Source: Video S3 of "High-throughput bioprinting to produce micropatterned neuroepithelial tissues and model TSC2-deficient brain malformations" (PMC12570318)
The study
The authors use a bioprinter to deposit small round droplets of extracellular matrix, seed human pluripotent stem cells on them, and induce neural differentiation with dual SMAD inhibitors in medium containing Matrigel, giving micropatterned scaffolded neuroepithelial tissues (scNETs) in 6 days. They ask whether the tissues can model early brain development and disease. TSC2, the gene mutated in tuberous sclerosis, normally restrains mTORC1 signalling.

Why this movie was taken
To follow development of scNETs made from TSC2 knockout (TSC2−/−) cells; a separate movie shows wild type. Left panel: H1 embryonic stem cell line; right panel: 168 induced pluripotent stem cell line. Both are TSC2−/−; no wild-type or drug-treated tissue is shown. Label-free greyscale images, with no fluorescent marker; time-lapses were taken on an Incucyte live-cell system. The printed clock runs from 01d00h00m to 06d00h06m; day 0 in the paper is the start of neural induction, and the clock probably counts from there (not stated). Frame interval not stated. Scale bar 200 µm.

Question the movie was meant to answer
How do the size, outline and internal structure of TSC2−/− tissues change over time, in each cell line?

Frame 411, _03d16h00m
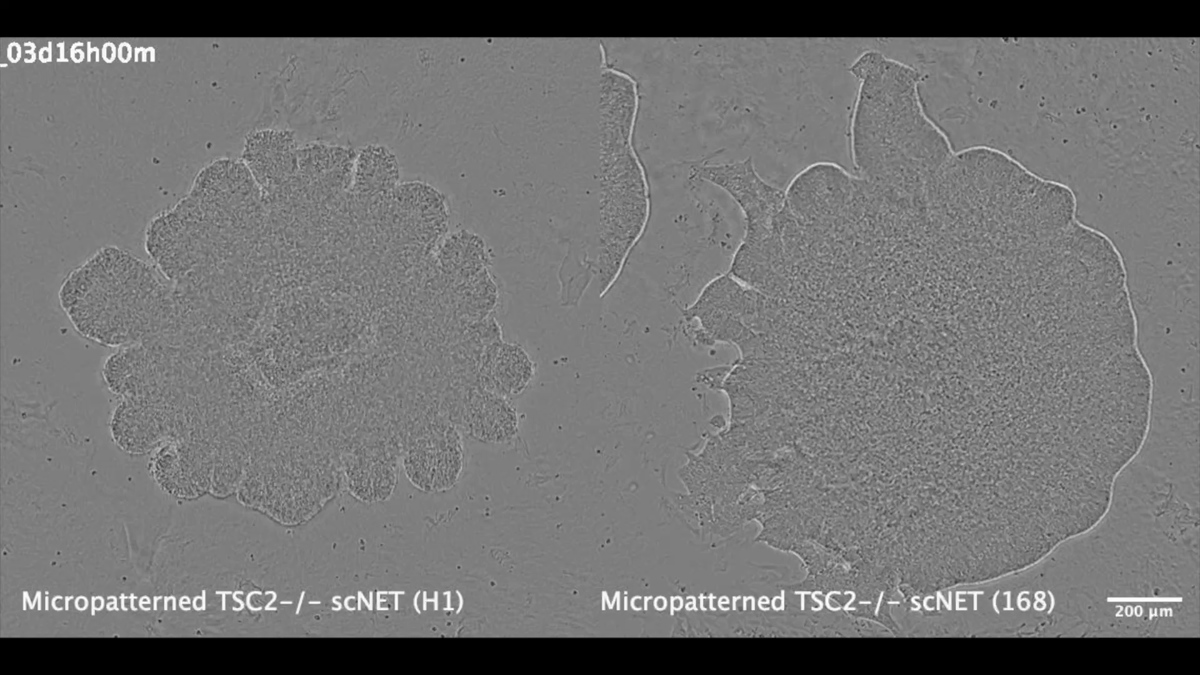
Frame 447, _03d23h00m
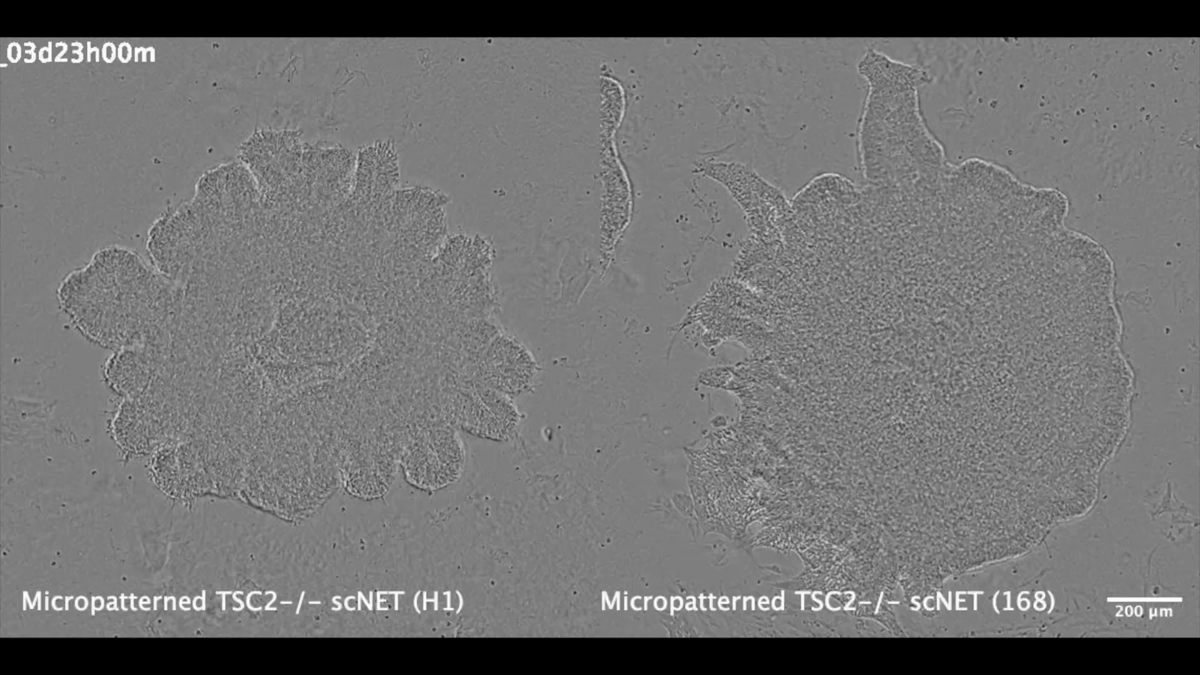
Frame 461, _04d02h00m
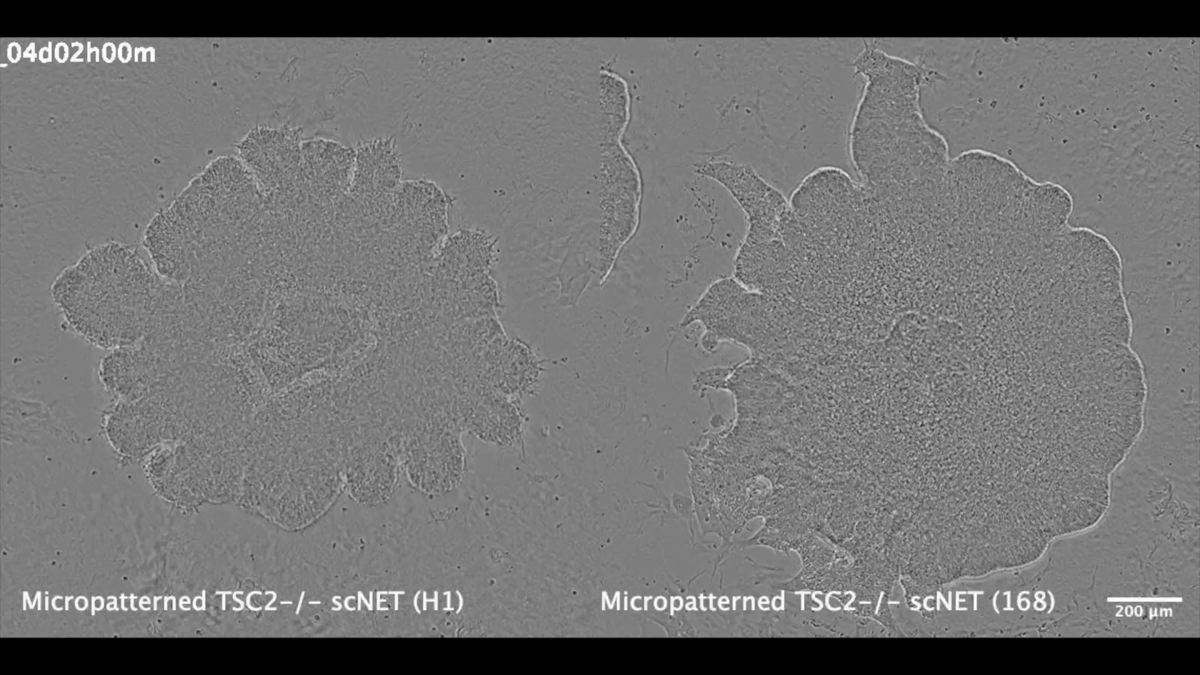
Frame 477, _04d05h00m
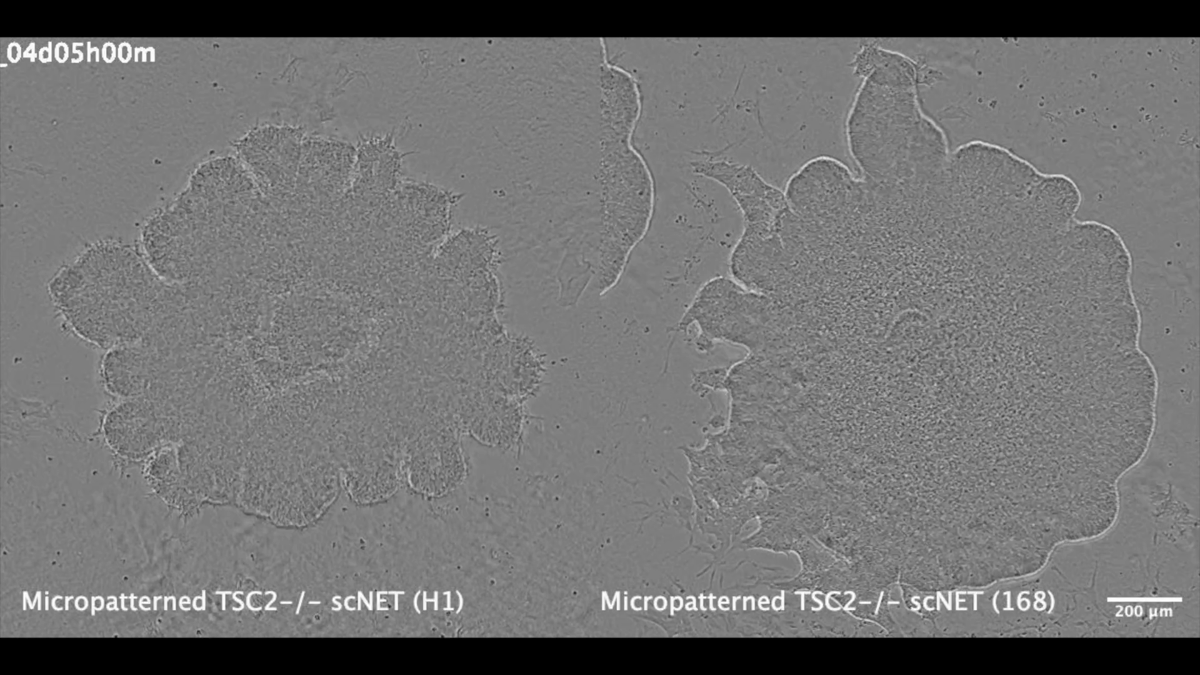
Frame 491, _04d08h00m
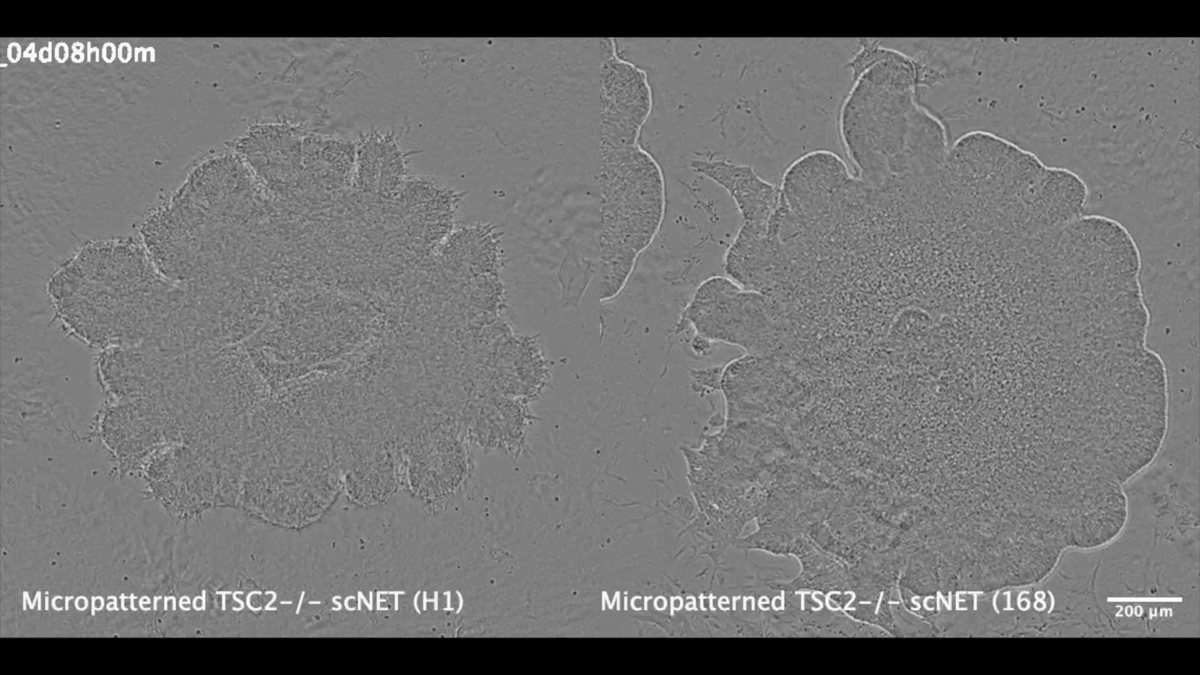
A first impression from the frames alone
168 expands in pulses: a stall on day three, then a contraction followed by about ten hours of spreading that overshoots the old edge. Seen: the 168 margin barely moves on day three and draws in by about 35 µm at 03d23h. It recovers by about 04d02h, then gains about 25 µm in each of two three-hour intervals, 20-25 µm in the next five hours, and only a few µm by 04d21h. After the 05d00h contraction it again recovers fast and then slows, but gains little net ground by 05d11h. The neighbouring colony follows the same course. Inference: expansion in this line may be limited by something a shared event renews, such as nutrients, growth factors or fresh Matrigel, rather than running at a constant mTORC1-driven rate. A mechanical reset of edge adhesions by the contraction itself is an alternative. Known: cells lacking TSC2 poorly restrain mTORC1 when growth factors are withdrawn, so medium-dependent spreading would be informative.

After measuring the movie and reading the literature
Tissues shrink, then spread, after likely dish handling
Lab-grown brain tissue lacking TSC2 almost stops spreading late on day three, pulls in within an hour and then spreads well past its old edge; normal tissues in the companion movie pull in slightly at the same frames, so the trigger looks like handling of the dish rather than the mutation, and what drives the later spreading is untested.

What cannot be tested comes first: there is no feeding log, sham exchange or signalling readout, so the cause stays inferred.

The first reader saw the TSC2-/- 168 tissue stall on day three, pull in, then spread beyond its old edge. Tracked along 34 rays against debris fixed to the substrate, this holds. The edge sits still for about eight hours, creeps back ~11 µm, drops 30 µm in an hour at 03d23h on all 34 rays, is back by 04d02h and reaches about +80 µm by 04d14h before levelling off. The neighbouring colony does the same. Debris does not move at the contraction. A 16 µm stage jump at 04d21h hid some late gain.

The wild-type movie is the key test. Its frames run in step with this one, and the odd timestamps and missing 12 hours fall exactly 24 clock hours apart, so both were very probably filmed in one run. At frame 447, 5 of 5 tracked tissues move inward: three TSC2-/- and two wild type. At 571, 4 of 5 do. In each wild-type panel these are the two most negative hourly steps, though only 4-7 µm, and wild-type H1 by area ranks them lower, 9th and 21st of 85. The event looks external. H1 knockout responds about as little as wild type, so the large 168 response cannot be credited to genotype.

Handling is the simplest trigger. Methods give a full change every two days with 2% Matrigel. Knockout dips at 01d23h (2 of 2 knockout, 0 of 2 wild type) and 03d23h fit. The 05d00h dip is off that schedule, and wild type shows no clear dip on its own day two.

Does fresh medium drive the later spreading? After 447, KO 168 gains 61 µm in ten hours against -11 before; wild types gain modestly (+15 vs 0, +12 vs +5), within one to two robust SDs of ordinary variation. After 571 none of these three gains much. KO H1 doubles its growth by area but not by rays. Against renewal, the scheduled feed at 01d23h was followed by no speed-up in either knockout. So the overshoot rests on one event, and a mechanical or thermal reset remains open.

The paper does not describe the pulses in the parts read; Figs 3, 4 and S3 show daily stills and endpoints. Figs 1, 2 and S2, wild type, were not opened as images. The nearest opened papers concern growth-factor loss between feeds and Matrigel over days. What is left as new is the hourly kinetics, mainly a caution: growth read from these movies depends on when the dish was handled.

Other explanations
1. Mechanical or thermal reset of the edge by the contraction itself (~30% for the overshoot). For: all panels contract together; a scheduled KO feed at 207 gave no gain. Against: the larger 571 contraction of KO 168 (-57 µm in 2 h) gave +9 µm net, where 447 (-30 µm) gave +61. At 571 the tissue may have met another limit, so not excluded.
2. Stage drift or focus (<3% for the contraction). For: real stage jumps at 01d23h, 02d22h, 04d21h; edge halo dims at 447. Against: debris does not move at 447 or 571 while the edge passes it; recovery takes hours; lobes and neighbour narrow. For the 4-7 µm wild-type dips (about 2 px) a focus contribution is harder to exclude.
3. TSC2/mTORC1-specific nutrient dependence (~10%). For: KO 168 amplitude is about 4-6 times WT at 447. Against: KO H1 (-8 µm) is close to WT (-5, -7 µm); one tissue per line plus one neighbour.
4. Intrinsic developmental rhythm (<5%). Against: simultaneous in lines and genotypes whose clocks differ by a day.

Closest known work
Nearest opened: PMC12570318, the source paper; same tissues and feeding interval, no edge kinetics. What is left as new is the hourly stall, contraction and overshoot in its videos.
PMC10646563 (opened by passages): Matrigel exposure changes early organoid architecture, shape and size. Same: Matrigel as a driver. Differs: days not hours, no contraction after re-dosing in the passages read.
PMC7866866 (opened by passages): bFGF is quickly lost in iPSC medium, hence daily refreshment. Same: depletion between feeds. Differs: undifferentiated cells, no edge kinetics.
PMC12390842 (not opened, abstract): live morphodynamics of early brain organoids.
PMC4754342 (not opened, abstract): amino acids and growth factors both needed to keep TSC2 cytoplasmic; background only.
Searches for medium-change or handling contraction found no direct report. That feeding and cooling disturb adherent cells is, to my knowledge, common bench experience.

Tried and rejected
Mask area for KO 168 (tissue leaves the frame) and WT 168 (mask leaks, giving false -50 µm steps) was rejected; ray edges used instead. KO H1 rays fail after ~frame 500; at threshold 6 its area is noisy and does not rank 571 as a dip (+29.9), at threshold 8 it does weakly (-1.2, 8th of 85). Background texture as a sign of exchange falls in KO 168 at 447 and in both 168 panels at 571 but rises in KO H1 at both, so it is not counted. A 02d22h step in KO 168 (+25 vs +3 over 10 h) coincides with a stage jump measured differently by two debris regions (4 and 10 px) and is not counted; if real, it is a speed-up without a contraction. Not run: any test of feeding or signalling, impossible from the movies.

